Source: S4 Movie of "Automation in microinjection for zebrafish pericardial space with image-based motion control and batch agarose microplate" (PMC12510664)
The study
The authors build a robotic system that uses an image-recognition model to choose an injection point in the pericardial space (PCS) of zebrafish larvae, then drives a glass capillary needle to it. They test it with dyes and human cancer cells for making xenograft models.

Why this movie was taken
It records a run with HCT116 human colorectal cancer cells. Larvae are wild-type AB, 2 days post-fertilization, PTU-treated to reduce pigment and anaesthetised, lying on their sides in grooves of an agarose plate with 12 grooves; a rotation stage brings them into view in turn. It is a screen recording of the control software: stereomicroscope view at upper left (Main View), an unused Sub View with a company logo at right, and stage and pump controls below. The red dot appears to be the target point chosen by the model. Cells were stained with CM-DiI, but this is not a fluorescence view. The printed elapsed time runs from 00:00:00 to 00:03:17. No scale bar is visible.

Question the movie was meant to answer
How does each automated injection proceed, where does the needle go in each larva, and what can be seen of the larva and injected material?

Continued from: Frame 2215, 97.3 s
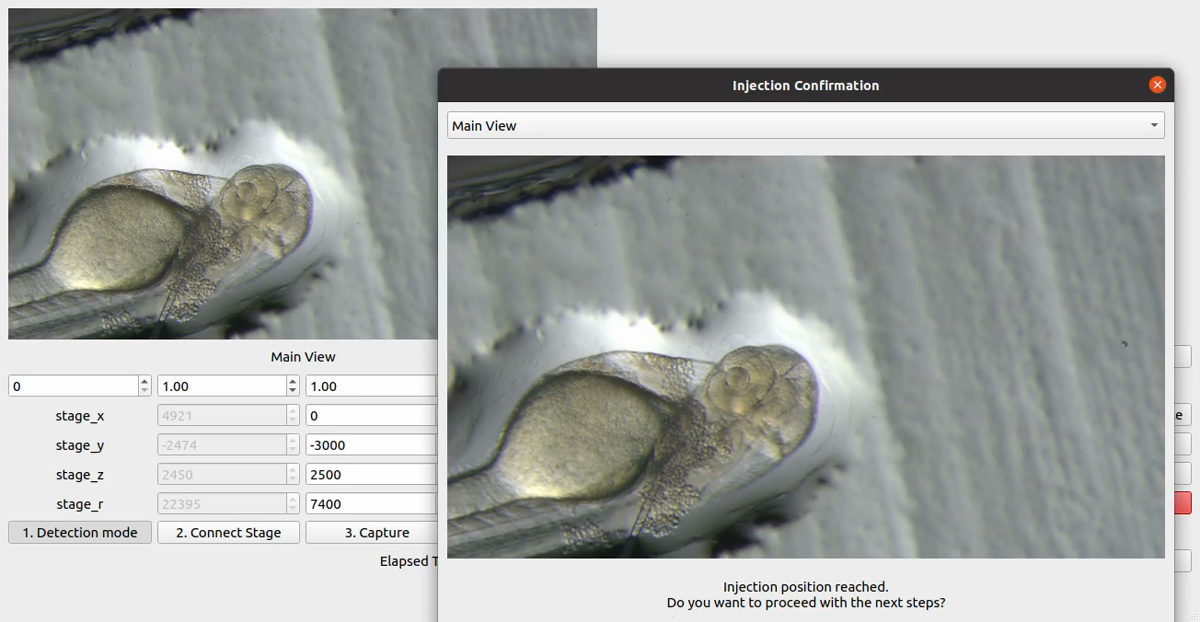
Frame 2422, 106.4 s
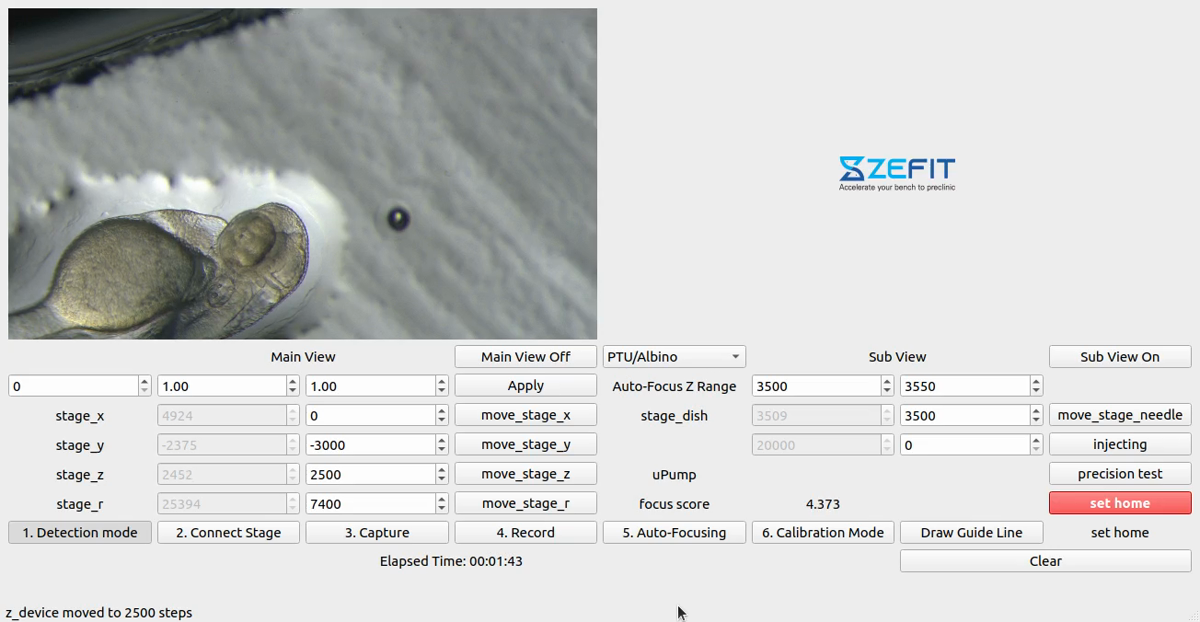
The sixth larva is released with HCT116-like clumps still attached, so withdrawal does not clear the probable spill. At 98.8 s, with the needle gone, rounded cells remain between yolk and head and in a trail across the trunk to its dorsal edge, roughly along the needle's path. This strengthens the reading of backflow along the shaft: the cells probably stick to one another and to the skin. Some may lie inside the pericardial cavity, but this view cannot separate the two. The yolk keeps a smooth outline, so there is no sign of rupture.

The seventh larva arrives with its target in the clear space between yolk and eye. Its pebbled ventral patch, probably hatching gland, is present before injection, while the region behind the head lacks clumps, a useful baseline for any cells that appear later. A small round structure behind the eye is probably the otic vesicle. By 106.4 s a dark blur over the trunk beside the front yolk suggests the approaching needle; entry and cell release are not visible.

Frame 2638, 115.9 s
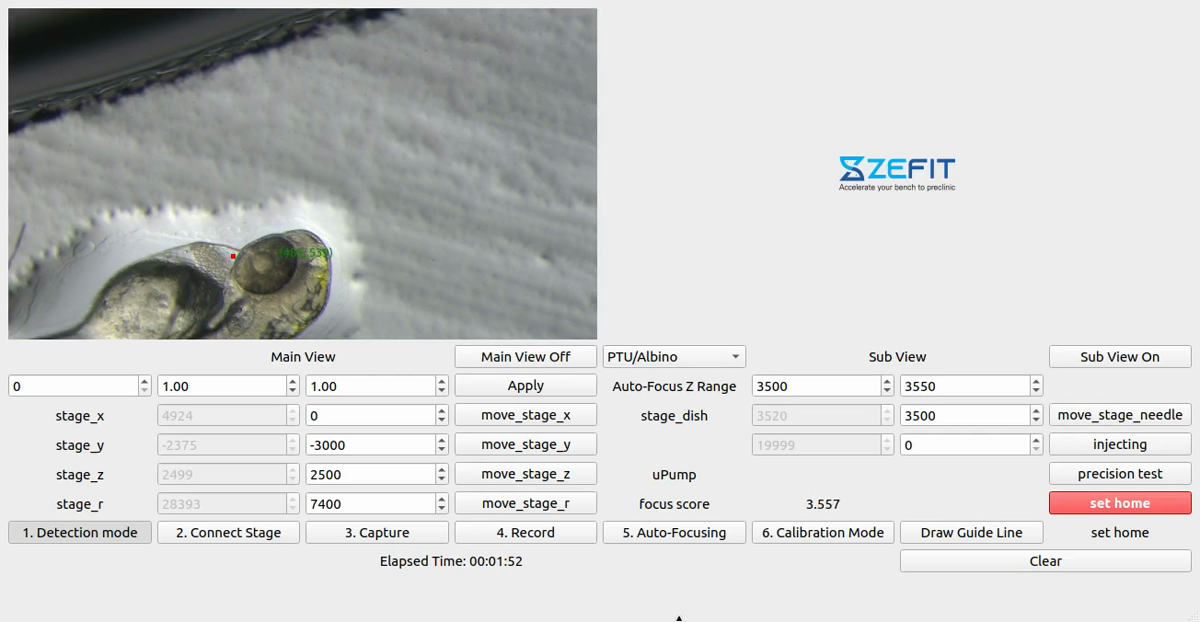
The seventh larva's pericardial wedge fills with brownish material, one of the clearest likely deliveries inside the body. By 107 s the capillary crosses the trunk behind the head toward the front of the yolk, and the eye has shifted toward the ventral outline while more of the head shows behind it, fitting the passive roll seen in earlier larvae. At 107.6 to 108.3 s the wedge between yolk and eye is still bright. It darkens in two steps, at about 108.6 and 109.7 s, losing roughly a quarter of its brightness, while the neighbouring yolk does not change. Two pulses of HCT116 suspension are the likely cause.

After withdrawal, at 111 to 112.5 s, the brownish wedge keeps a sharp edge along the yolk and body wall, so the material is probably held in the pericardial space. No clumps or trail resemble the sixth larva's, and the yolk stays smooth. The eye keeps its new position, so the body has turned in its groove.

An eighth larva arrives, its target at the ventral edge of the pericardial region, between eye and yolk beside probable hatching-gland cells. Its eye is darker, suggesting more retinal melanin, and the pigment over its head is probably in xanthophores, whose pteridines PTU does not block as it blocks melanin. Dark patches on the yolk precede injection; they could be melanophores or shading. No needle has reached this larva.

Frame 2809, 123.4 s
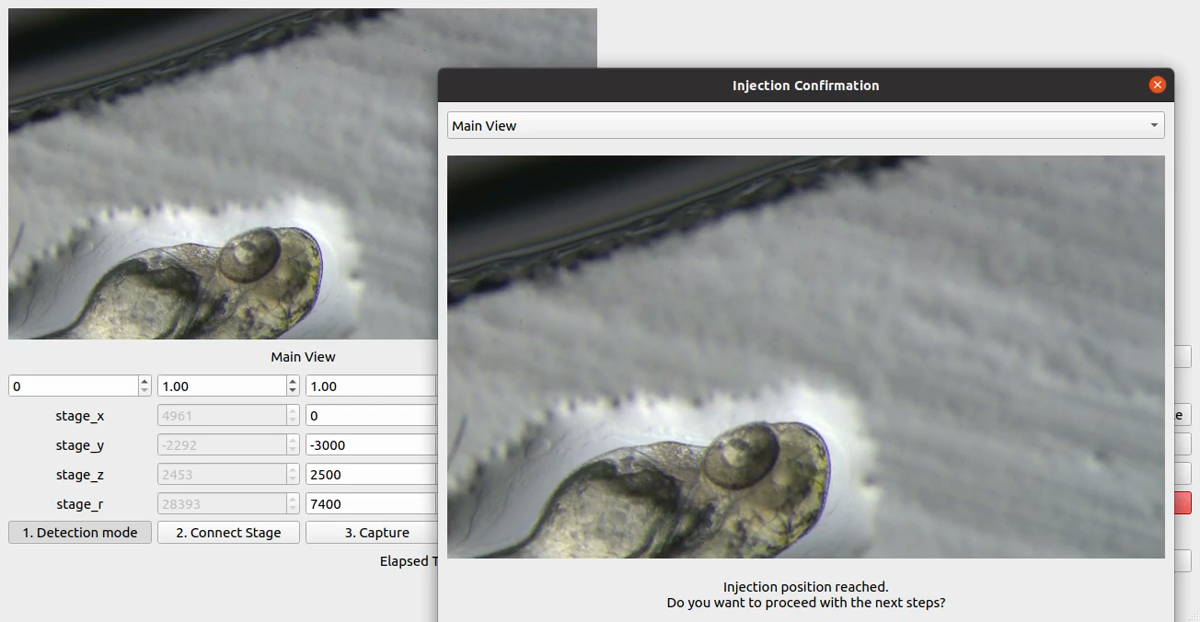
The eighth larva rolls under the advancing needle, and its front yolk then yields in steps that suggest fluid has begun to enter. Between about 119 and 120.2 s the eye shifts toward the ventral outline and looks smaller, while more of the domed head appears behind it. The software reports the needle reaching its position at 119.9 to 120.2 s, so the turn accompanies the advance. Refocusing could make the lens stand out, but would not rearrange eye and head this way. The new pose holds with no tail flick, which suggests passive turning under anaesthesia.

At about 121.6 s, and again at 123.0 s, with the eye still, the front yolk margin draws back in small steps and the adjoining tissue grows slightly darker and browner. The needle's reported position does not change at these steps, so pulses of suspension entering the pericardial space are probable, though continued needle pressure on the soft yolk remains possible.

The shaft is hard to separate from the dark tissue behind the head, so entry cannot be judged directly. No clumps lie over the skin and no yolk escapes. HCT116 delivery is likely beginning but not proven.

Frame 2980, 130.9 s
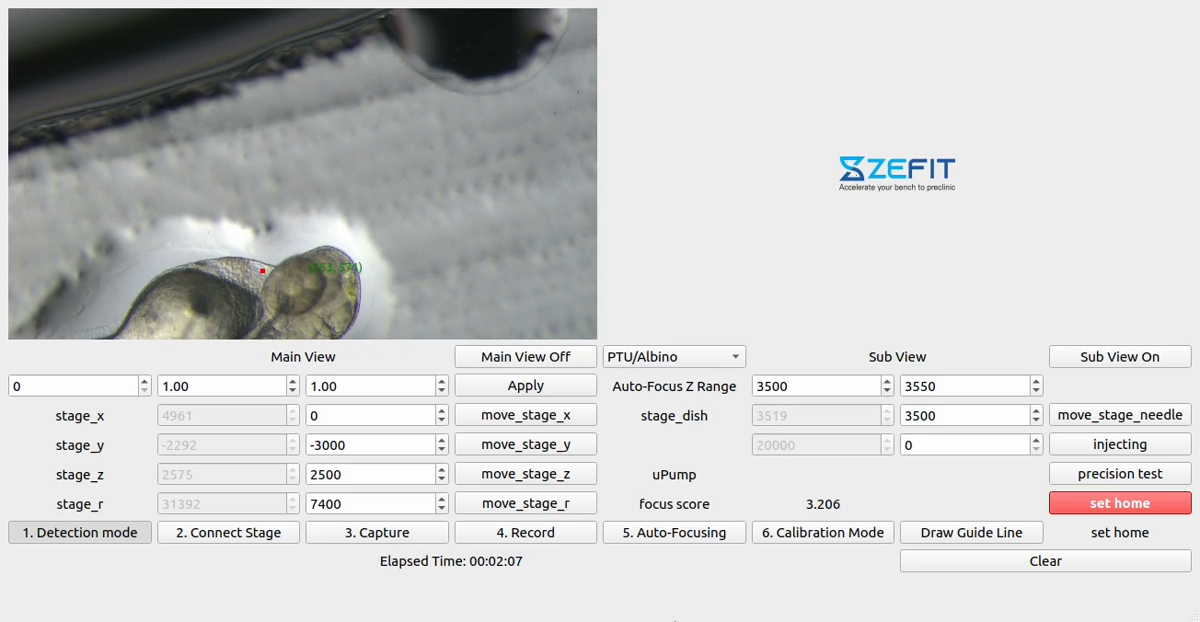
The eighth larva is released in its rolled pose with probable HCT116 suspension in its pericardial wedge. At 124 to 126 s, as the needle leaves, the region between yolk and eye looks granular and brownish where it was pale before the needle arrived, and the front yolk margin remains drawn back. A needle push alone would be expected to relax, so retained suspension is the better explanation. The tint stays within the body outline, with no clumps like the sixth larva's. The eye stays near the ventral outline with the domed head behind it, a passive turn that persists rather than elastic compression of the head. The body does not flick and no yolk spills.

A ninth larva arrives by 128.4 s, its paler eye suggesting less retinal melanin. A clear wedge between yolk and eye is probably the pericardial region with its overlying tissue, and the target lies near its ventral edge, beside the eye. As focus shifts, the lens blurs while pebbled cells, probably hatching gland, sharpen in the wedge, so they are not new graft cells. A dark spot over the front yolk at 130.9 s is probably the out-of-focus needle approaching; the yolk outline is undisturbed and entry is not evident.

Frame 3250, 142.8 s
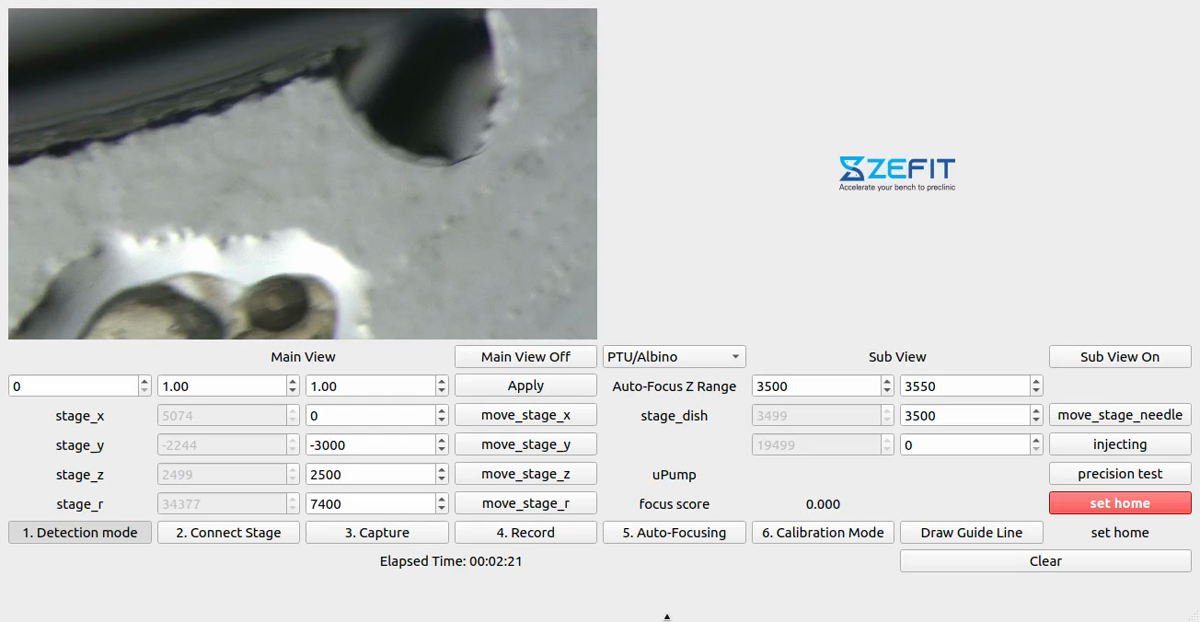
The ninth larva gets a large burst of cell suspension, and part of it spills outside the body. Between 132.9 and 133.6 s, as the needle reaches its set position, the eye shifts toward the ventral outline with more of the domed head behind it, the same passive roll as before, and the front yolk margin becomes indented. The pose then holds, and at 135.0 s the gap between yolk and eye is still fairly pale.

From about 135.3 s a brownish, fuzzy cloud spreads over the front yolk. By 137 to 138 s it fills the gap between yolk and eye and projects past the ventral body outline in a ragged fringe, while the eye stays sharp and still. Neither roll nor shading explains material beyond the outline. It is very probably HCT116 suspension flowing over the near-side skin or out through a puncture; its blur suggests it lies outside the focal plane, as the third larva's cloud did. The fringe persists after release, at 140 to 141 s. Some cells may also be inside, but the cloud hides the cavity. No yolk visibly escapes and no body flick is seen.

A tenth larva has arrived by 142.8 s. Its dark eye suggests more retinal melanin, though it is out of focus, and clear tissue separates eye from yolk. No target or needle contact is evident.

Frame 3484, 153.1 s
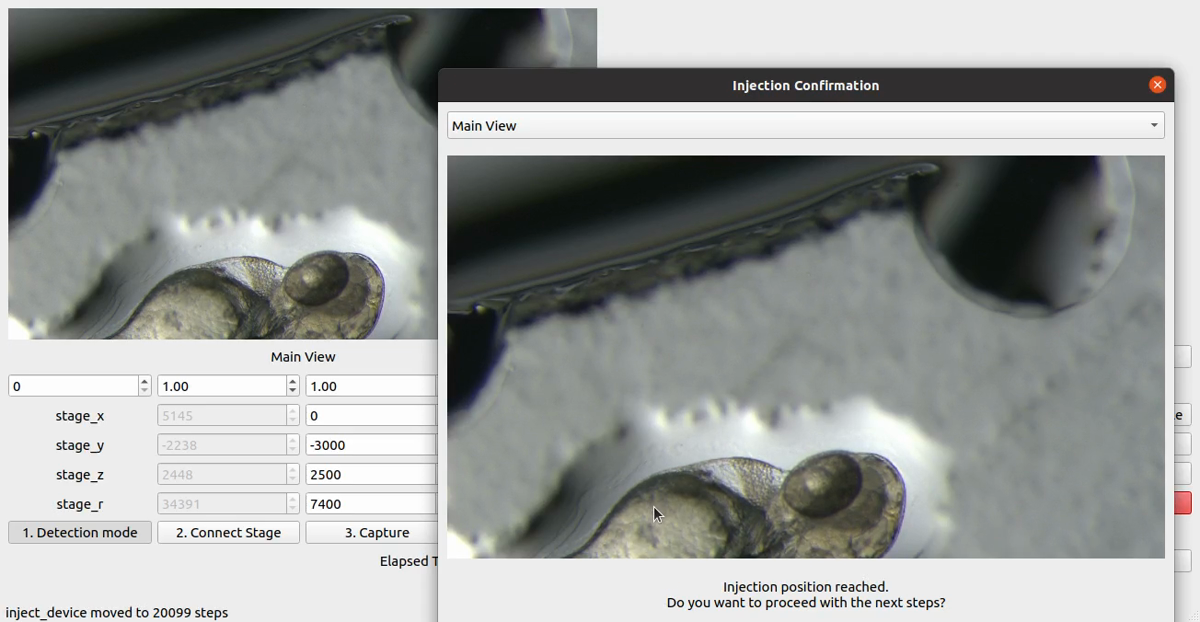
The tenth larva is held at the injection position, after another probable passive roll, and its pericardial region has not yet filled. The target at 144 to 146 s lies at the ventral edge of the clear wedge between yolk and eye. Between 148.4 and 149.1 s the eye shifts to the ventral outline and looks more oval, with more of the head behind it. The focus had already settled, and the final needle advance is reported at 148.7 s, so the push of the needle probably turned the unanchored body. The pose then holds to 153 s without a flick, consistent with anaesthesia.

While eye and head lie almost still, the tissue in the wedge keeps flickering back and forth, several times more than they do. This is probably the beating heart moving the pericardial wall, although its chambers are not resolved.

The front yolk has a dark, uneven margin, probably from pressure or shading, but no yolk escapes. Pebbled cells in the wedge are probably hatching gland. The wedge stays bright and gains no clumps, and the needle is drawn back slightly at about 152 s, perhaps to free its tip. The dorsal side is largely out of view, hiding needle entry and any backflow there.

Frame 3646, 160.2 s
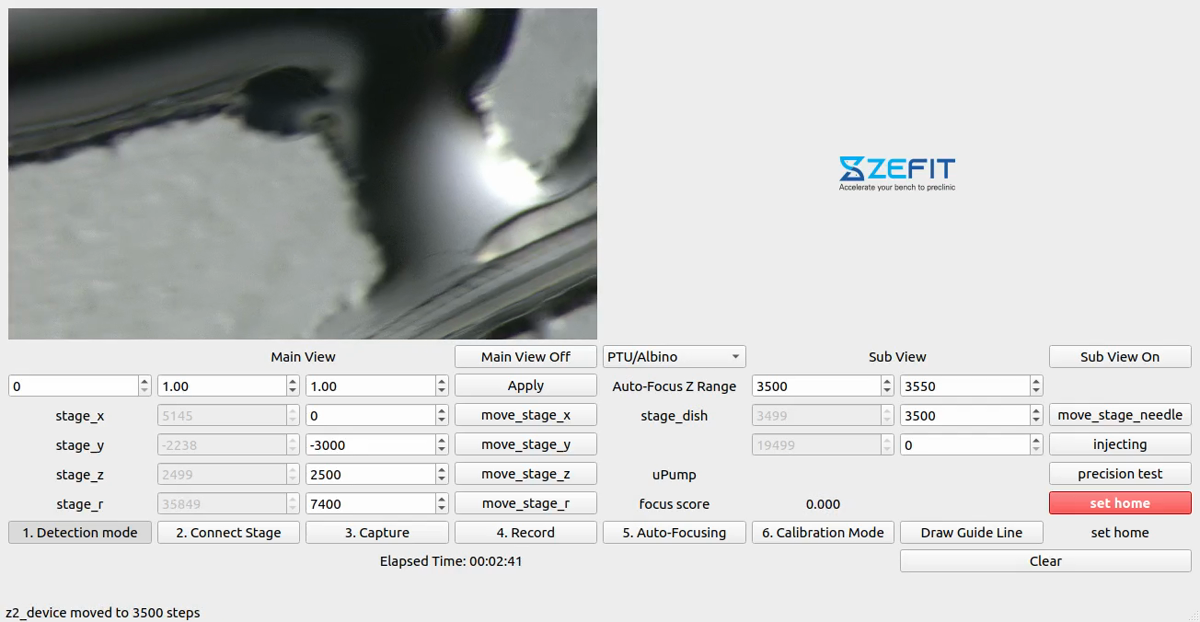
The tenth larva's pericardial wedge fills during the last seconds on the needle, so HCT116 cells are probably delivered here. Soon after the needle is drawn back slightly, the wedge darkens in steps at about 154, 155 and 156.4 s. Brownish material appears first at its deep corner beside the front yolk and then spreads ventrally under the pebbled hatching-gland cells, while eye and main yolk barely change. The bright strip along the front yolk margin disappears as the space fills. Pulsed flow from a partly blocked needle is a likely cause; partial clogging is common in robotic cell injection [PMC13055049].

After the needle backs out, at 157.8 to 159 s, the wedge remains brownish and bounded by the yolk and body wall, so at least some material is probably retained. The eye remains at the ventral outline, again fitting a passive roll that persists. The body does not flick, no clumps lie over the visible skin and no yolk escapes along the visible margin. Backflow along the hidden dorsal side remains possible.

By 160.2 s this larva has been carried away and only agarose and a passing trunk are in view, so neither healing of the puncture nor longer retention can be followed.

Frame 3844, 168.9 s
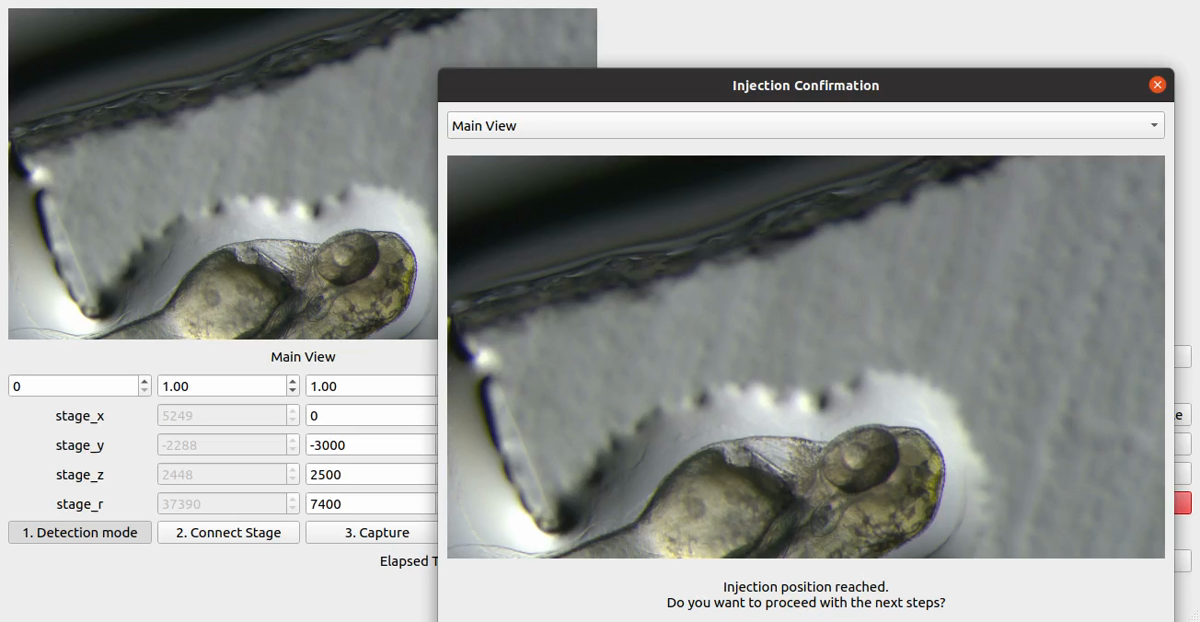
The eleventh larva reaches the injection position, and its body probably rolls under the needle's push before fluid begins to displace its yolk. At first the target lies in the clear wedge between yolk and eye, within the pericardial region. Between 166.0 and 167.3 s, around the reported final advance, the eye moves to the ventral outline and becomes smaller and more oval, exposing more head with patches of probable xanthophores. No tail flick is visible, which again fits passive turning under anaesthesia, although much of the trunk is out of view.

At about 168.4 s, with the eye still and no further needle advance reported, the front ventral yolk margin jumps back and becomes darker and notched, leaving clear tissue above it. Continuing roll explains this poorly, and a static push would not act more than a second after the needle stopped. A pulse of fluid entering the pericardial space is probable, as in the eighth larva, though a late slip of tissue along the needle is possible. The wedge is not yet brownish and no clumps emerge, so few cells may have come with it. No yolk escapes. The dorsal entry site is largely hidden.

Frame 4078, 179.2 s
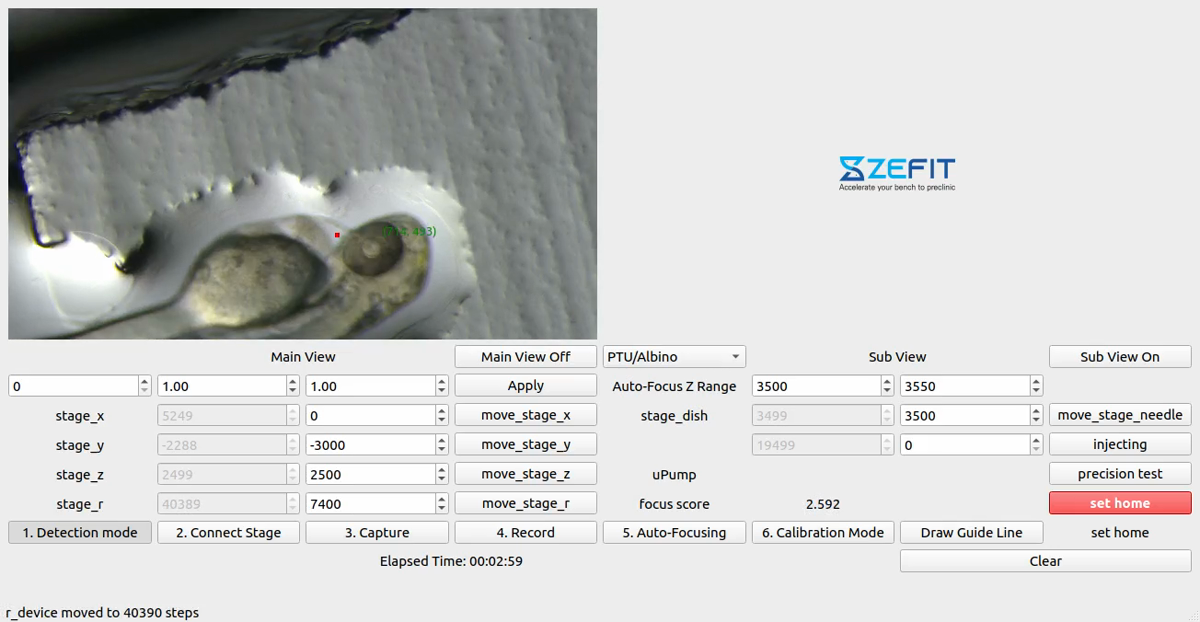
The eleventh larva's pericardial region keeps filling in pulses, and its wedge is granular and brownish when it is released. While the eye holds still, the front yolk notch deepens at about 169.8 and 171.9 s, and from about 173 s the clear wedge grows darker and more granular, with another step near 174.4 s. A static push on soft yolk would not advance this way, so suspension entering the space is the better reading. Early pulses mainly move the yolk, and the tint comes later, perhaps because fluid precedes the cells.

After the needle is withdrawn, at 175.8 to 176.8 s, the wedge looks brownish throughout and still does at 177.5 s despite a focus change, so HCT116 cells are probably retained there. The eye stays at the ventral outline, again fitting a lasting passive roll. No clumps lie over the visible skin, no yolk escapes and no flick is seen.

A twelfth larva has arrived by 179.2 s. Its yolk is smoothly rounded, and the target lies near the ventral edge of the clear wedge between yolk and eye, within the pericardial region. No clumps or needle contact are evident, giving a useful pre-injection baseline.

